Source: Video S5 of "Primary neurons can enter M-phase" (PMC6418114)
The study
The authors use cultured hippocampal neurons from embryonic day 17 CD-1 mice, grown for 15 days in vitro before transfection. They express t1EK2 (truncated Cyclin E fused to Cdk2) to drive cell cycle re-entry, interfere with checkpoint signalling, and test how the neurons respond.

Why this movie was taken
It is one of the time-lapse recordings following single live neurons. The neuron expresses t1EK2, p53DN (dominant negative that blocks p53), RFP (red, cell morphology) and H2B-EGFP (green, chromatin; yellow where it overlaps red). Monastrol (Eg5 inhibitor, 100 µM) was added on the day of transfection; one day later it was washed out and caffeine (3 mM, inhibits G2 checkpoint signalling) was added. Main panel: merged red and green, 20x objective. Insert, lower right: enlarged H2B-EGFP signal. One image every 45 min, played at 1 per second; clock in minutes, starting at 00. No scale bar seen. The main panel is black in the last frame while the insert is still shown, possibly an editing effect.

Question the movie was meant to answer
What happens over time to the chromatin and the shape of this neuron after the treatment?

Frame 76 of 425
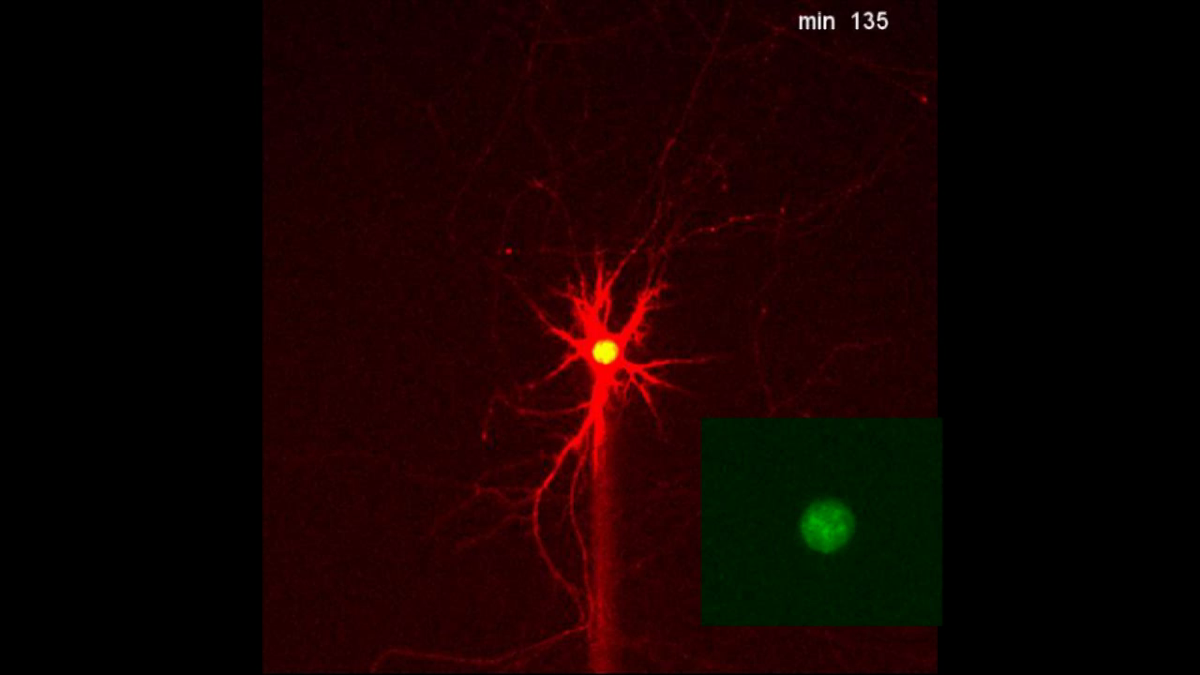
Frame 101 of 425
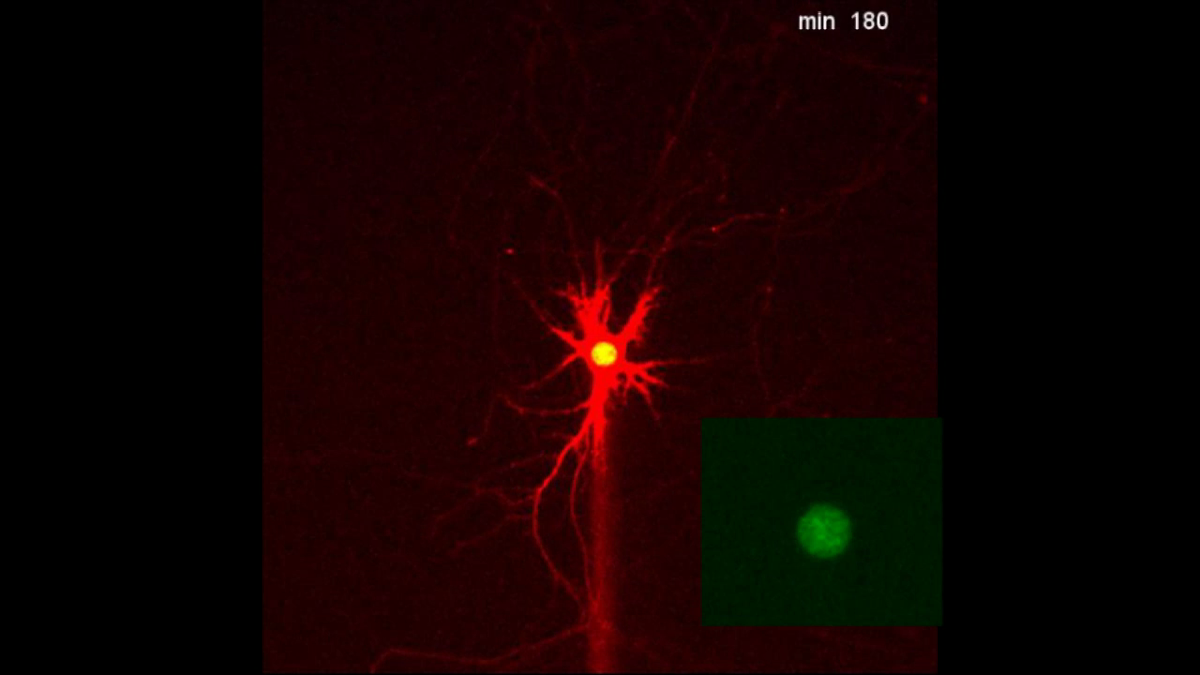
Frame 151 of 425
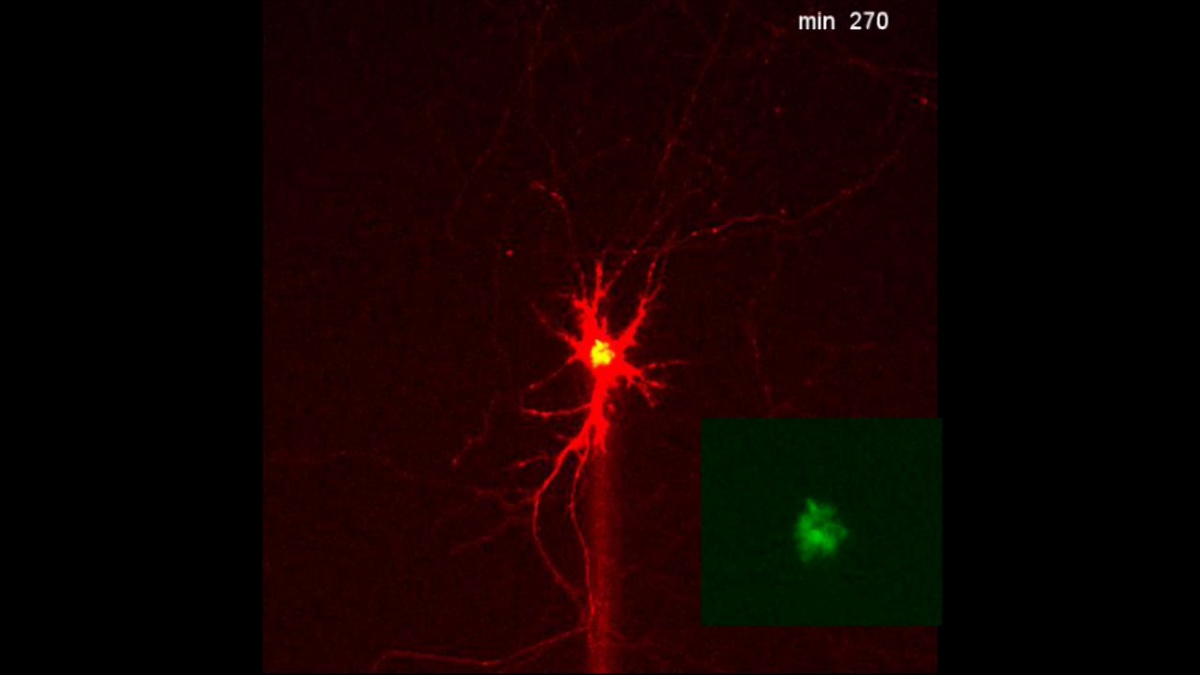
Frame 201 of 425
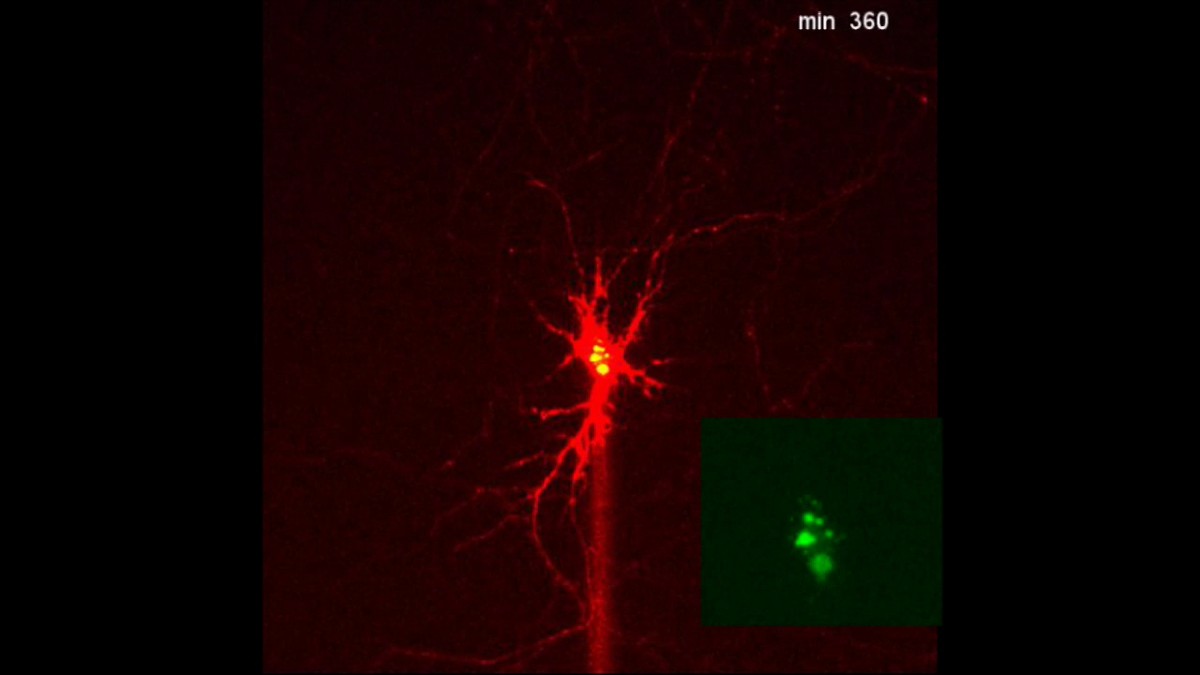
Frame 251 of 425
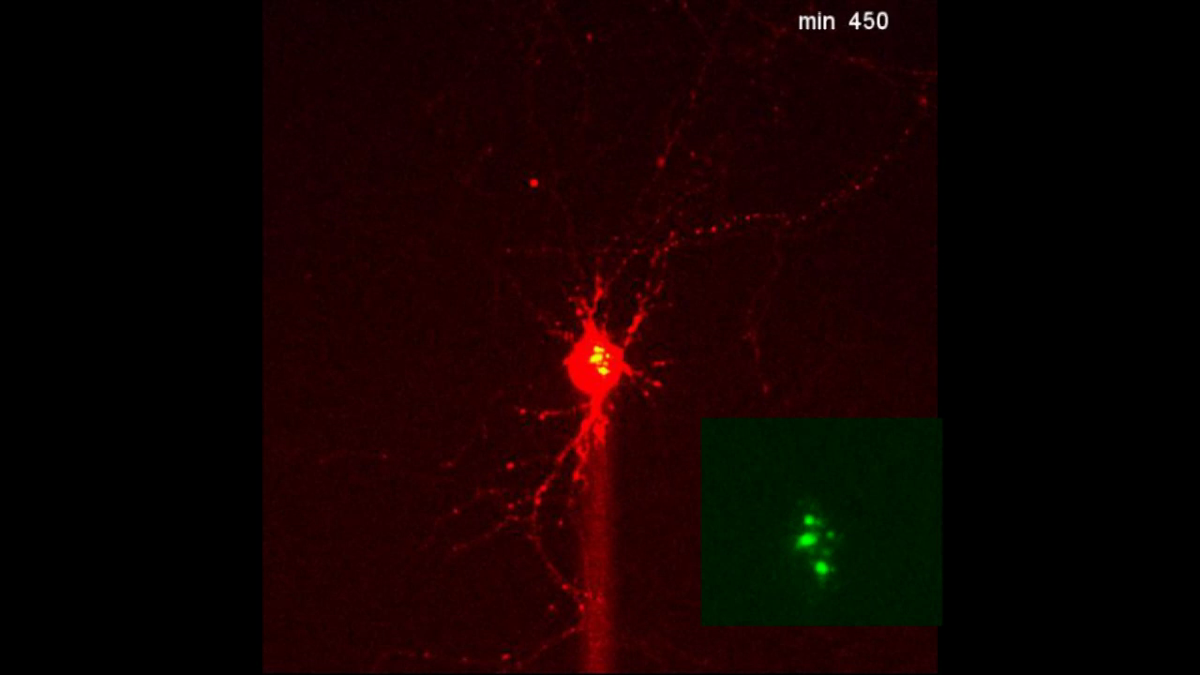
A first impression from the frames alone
Chromatin collapses within about two hours of mitotic entry, before the soma swells and the arbor beads extensively. Seen: the nucleus is smooth and round at minute 225, a ragged chromosome cluster at 270 and an irregular mass at 315. It is a set of bright, dense clumps at 360, when the soma is still unswollen and most neurites are still continuous. Soma swelling follows at 405 and general beading by 450. The condensed, scattered state therefore lasts at least 45 and less than 135 minutes. Established knowledge: cycling cells held in mitosis often survive for many hours before dying or slipping out. Inference: this neuron either has very little tolerance for mitosis or carried damaged or under-replicated DNA into it, and death began at the chromatin despite p53DN. The order differs from the Video S4 neuron, where the arbor beaded while the nucleus was in interphase, so the same treatment may lead to at least two routes of death.

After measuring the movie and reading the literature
Forced-mitosis neuron: chromatin collapses before its body swells
In one recorded neuron pushed into mitosis, most of the chromatin collapsed into dense balls within about two hours, one image before the cell body swelled and before its branches beaded widely, although the branches had already been shrinking and a few small beads were already present.

What is missing comes first: this is one neuron at 45-minute steps, with no caspase, envelope, damage or membrane marker, so cause is untested.

Seen: the nucleus is round until minute 225, a ragged mass with arm-like projections at 270 and 315, and mostly separate bright balls at 360. Contrast rises from 0.53 to 0.77 between 315 and 360 while total H2B signal is unchanged in that step. The soma is unswollen at 360 (radius 18.8 px), then 24.7 at 405 and 26.6 at 450. Continuous neurite signal is steady from 225 to 360 and halves by 450. The first reader's sequence is confirmed as worded.

Four results limit it. One of three main chromatin masses stays large and dim until 405 and is dense only at 450, after the soma has swollen. The arbor had lost about 40% of its continuous signal before chromatin condensed. A few fine beads are visible at 270-315. And contrast alone cannot identify collapse, because a neuron in M-phase in Video S3 reaches the same values. So 'most chromatin collapses before soma swelling and wide beading' holds; 'death began at the chromatin' does not follow.

Comparison: 0 of 5 other movies repeat it. In S4 the arbor is beaded by 135 min but the nucleus keeps its size until 360 and shrinks at 405. The orders differ, one neuron each. The S3 neuron keeps ragged chromatin about 4.5 h, under MG132, and the S7 neuron keeps condensed chromatin over 855 min, with TOP2alpha. Two of two usable comparisons thus speak against a general intolerance of mitosis; other drugs and constructs weaken that test.

The likeliest reading is apoptosis-like collapse in or just after an abortive mitosis. The supplement supports the end state: Fig. S1y, a fixed apoptotic neuron, shows DNA balls in a soma with continuous dendrites, while ragged prometaphase-like neurons lack active caspase-3. Damaged DNA as the trigger is inferred from population gamma-H2AX. Slippage into small nuclei, or a neuron already dying, remain open.

The source reports that neurons occasionally die in interphase or after attempting M-phase; it gives neither timing nor order. Death of neurons passing G2/M and death after checkpoint abrogation are known. What is left is a timing and ordering hypothesis from one cell per route. It needs many neurons imaged every 2-5 min with envelope and caspase reporters.

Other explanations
(a) Slippage into several small nuclei, then death, about 0.2. For: the lower lobe at 360-405 is round and smooth and condenses later. Against: the other balls are much brighter than the interphase nucleus when first seen; no envelope marker.
(b) The neuron was already dying before condensation, chromatin a later readout, about 0.15. For: arbor loss from 0 to 225 min and fine beads at 270-315. Against: authors say dendritic RFP loss usually accompanies condensation; S3 right shows dendritic beading without chromatin collapse.
(c) Ragged chromatin already apoptotic, no mitosis, about 0.05. Against: arm-like projections in two images. pH3 and lamin were not imaged here.
(d) Artefact: clipping affects peak values, not shapes or soma radius; focus change would not swell the soma and fragment branches. Phototoxicity is not excluded as a cause of death.

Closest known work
Nearest: PMC6418114 (source, opened): same movie, same event named; Fig. S1y shows the same end-state chromatin. Left as new: timing and order in one cell.
PMC3669015 (passages opened): differentiating tetraploid chick retinal ganglion neurons that pass G2/M die by apoptosis; same link, fixed cells, no order; with nocodazole 11 of 110 were pH3 positive and only 2 of 110 pyknotic, which speaks against mitosis alone being rapidly fatal.
PMC4673251 (passages opened): checkpoint abrogation in irradiated HONE1 cells, H2B time-lapse at 5 min with deaths; cancer cells, no neurites.
PMC4868679 (passages opened): taxol-held cells die after about 10.2 h on average, 31.2 h with MG132, 3.5 h without Mcl-1.
PMC7542455 (passages opened): cyclin E1 with ATR/WEE1 inhibition raises mitotic defects without altering mitotic duration.
PMC8656038 (review, passages opened): mitotic catastrophe seen mainly in p53-deficient cells.
PMC13337492 (passages opened): CDK1- and caspase-dependent apoptosis as an alternative to premature mitosis.

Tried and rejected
First script failed on a missing module. Soma area by opening was rejected (2,508 px at 225 min because thick dendrites merged) in favour of inscribed radius. First S3 nuclear crop missed the nucleus, redone. CV and half-signal share rejected as stand-alone markers of collapse, since S3 M-phase overlaps; S7 values are clipped. Bead counts are noisy (25 at time 0, 14 at 225) and support only the late rise. Literature search for neuronal order of death gave nothing nearer.

